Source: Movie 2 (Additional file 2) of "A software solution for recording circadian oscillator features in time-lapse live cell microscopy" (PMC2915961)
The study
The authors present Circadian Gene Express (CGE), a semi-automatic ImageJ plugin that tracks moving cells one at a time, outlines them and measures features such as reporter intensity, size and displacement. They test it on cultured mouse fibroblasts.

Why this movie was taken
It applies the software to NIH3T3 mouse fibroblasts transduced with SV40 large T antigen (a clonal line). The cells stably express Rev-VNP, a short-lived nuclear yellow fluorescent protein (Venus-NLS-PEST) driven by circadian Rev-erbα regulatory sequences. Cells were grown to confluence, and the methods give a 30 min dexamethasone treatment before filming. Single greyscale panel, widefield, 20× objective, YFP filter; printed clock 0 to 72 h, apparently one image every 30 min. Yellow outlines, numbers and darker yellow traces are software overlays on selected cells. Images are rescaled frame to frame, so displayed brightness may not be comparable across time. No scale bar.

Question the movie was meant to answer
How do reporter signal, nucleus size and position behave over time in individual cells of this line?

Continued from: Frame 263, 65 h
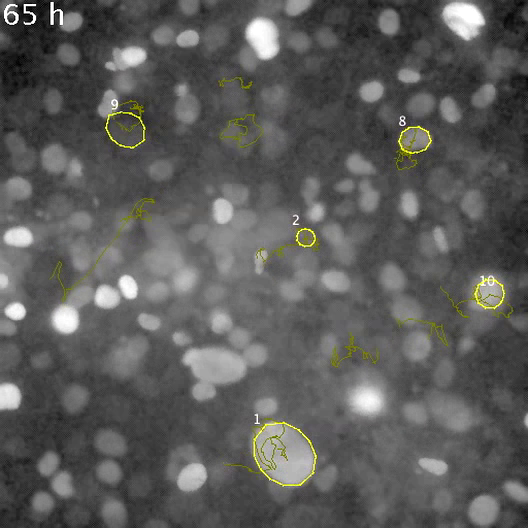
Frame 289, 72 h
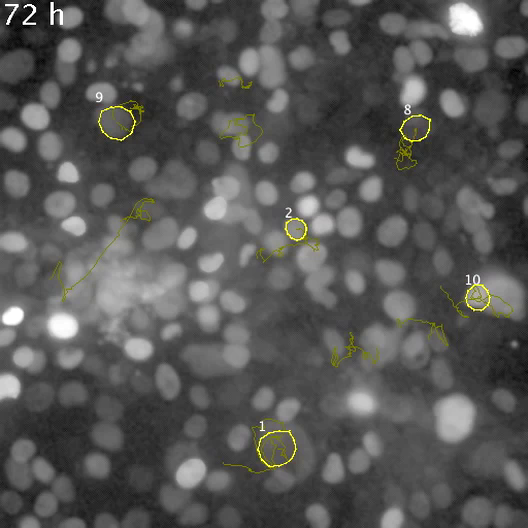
A third wave of Rev-erbα output broadens as cell 1 completes its second fall. Its giant nucleus dims steadily to near background while many nuclei around cell 2 stand out more. The far giant nucleus instead holds close to saturation, and a large nucleus between cells 1 and 10 brightens strongly, so phases still differ. Cell 1's outline shrinks after 69 h although a faint wide disc remains, so its apparent shrinkage is segmentation. Cell 8 dims, and the broad lobed nucleus nearly disappears.

The bright pair near cell 4's old path, probably the one formed near 61 h, breaks down within an hour but not in step. Both nuclei stay intact to 70 h. At 70.5 h one has burst into a diffuse body with a brighter remnant while the other is still compact; by 71 h both are gone and reporter fills a broad, ragged body with thin processes. Two nuclei in one mitotic cytoplasm would be expected to open nearly together, and mitotic entry so soon after the 61 h division would be unusual. Envelope rupture in dying cells is therefore at least as plausible as joint mitosis after failed cytokinesis, and no compact nuclei have re-formed by 72 h.

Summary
Each T-antigen fibroblast runs its own clock. CLOCK-BMAL1 is known to drive Rev-erbα until PER/CRY repress it, and rapid turnover lets nuclear Venus-NLS-PEST follow promoter output. The layer starts bright, sinks to a trough near 12 h, peaks near 23 h, falls to 37 h, peaks near 48 h, falls to 61 h and is rising again at 72 h. Many cells therefore share a rough daily rhythm, perhaps aligned by dexamethasone. Others run out of phase: cell 1's giant nucleus is dim near 20 h, saturated at 30-34 h, dim near 49 h, bright again at 60-61 h and faint by 72 h.

Division continues despite confluence, as expected when T antigen disables Rb and p53. Mitotic cells release reporter into the cytoplasm, and new nuclei re-import it, often within about an hour. Some nuclei become lobed or fragmented, suggesting missegregation or death. Crowded cells still move: cell 4 travels four to five nuclear diameters between 10 and 20 h, then stays local.

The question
Partly answered. Cell 1 gives the best single-cell rhythm: successive peaks and successive troughs both lie about 29 h apart (20, 32, 49 and 61 h). Cell 7 peaks near 21-22 and 45-46 h, but division at 22.5 h interrupts the first. Two cycles cannot fix a period, and rescaling and saturation prevent reliable amplitudes. The wave times are not made by rescaling: the paper's companion movie of NIH3T3 cells with this reporter, which shows no sign of rescaling, peaks near 23 and 48 h with troughs near 12, 35 and 60 h.

Nuclear size changes mainly through growth and probable division (cells 4 and 5 near 8.5 h, cell 7 at 22.5 h, cell 3 near 23 h). Cell 1's nucleus widens over the movie, but its reporter falls and rises without matching area changes, and its outline underestimates it at 72 h. Movement varies between cells and shows no evident daily rhythm. Track switches and lost outlines limit all three measures: cell 10's outline sits beside its nucleus from 1.5 to 7 h, and cell 2's collapses at 32 h. No untransduced culture is shown here.

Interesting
Giant, probably polyploid nuclei can sustain reporter cycles without visible division. Cell 1 peaks near 32 and 61 h; the far giant is saturated from 35 to 45 h, lowest near 54 h and close to saturation again from 66 h. Both run later than the main waves, so ploidy or escape from division might alter clock timing. Confidence is high that cell 1 cycles, moderate for the far giant, whose nucleus wrinkles and shrinks during its second rise, and low for a size link, because the ordinary-sized nucleus of cell 8 also peaks late, near 57 h. Measure DNA content and period in many cells, including cells made polyploid by blocking cytokinesis.

Sister nuclei between cells 8 and 10, formed near 49 h, brighten together and dim together from about 62 h. Daughters may inherit clock phase. Confidence is moderate, from one well-followed pair. In cycling NIH3T3 cells with the same reporter, divisions fall about 5 h before a reporter peak, but dexamethasone transiently uncouples the two (PMC4299496). Here cell 5 divides in the trough at 8.5 h and cell 7 at its peak, which fits loose coupling. Compare many sister pairs with unrelated neighbours, and time divisions against each cell's own peak.

The paired nuclei near cell 4's old path, probably formed near 61 h, break down at 70.5-71 h, one about half an hour before the other, as reporter fills one ragged body. Staggered rupture leans toward death, though failed cytokinesis followed by mitosis is possible. Confidence is low. Image membrane, chromatin and caspase markers.

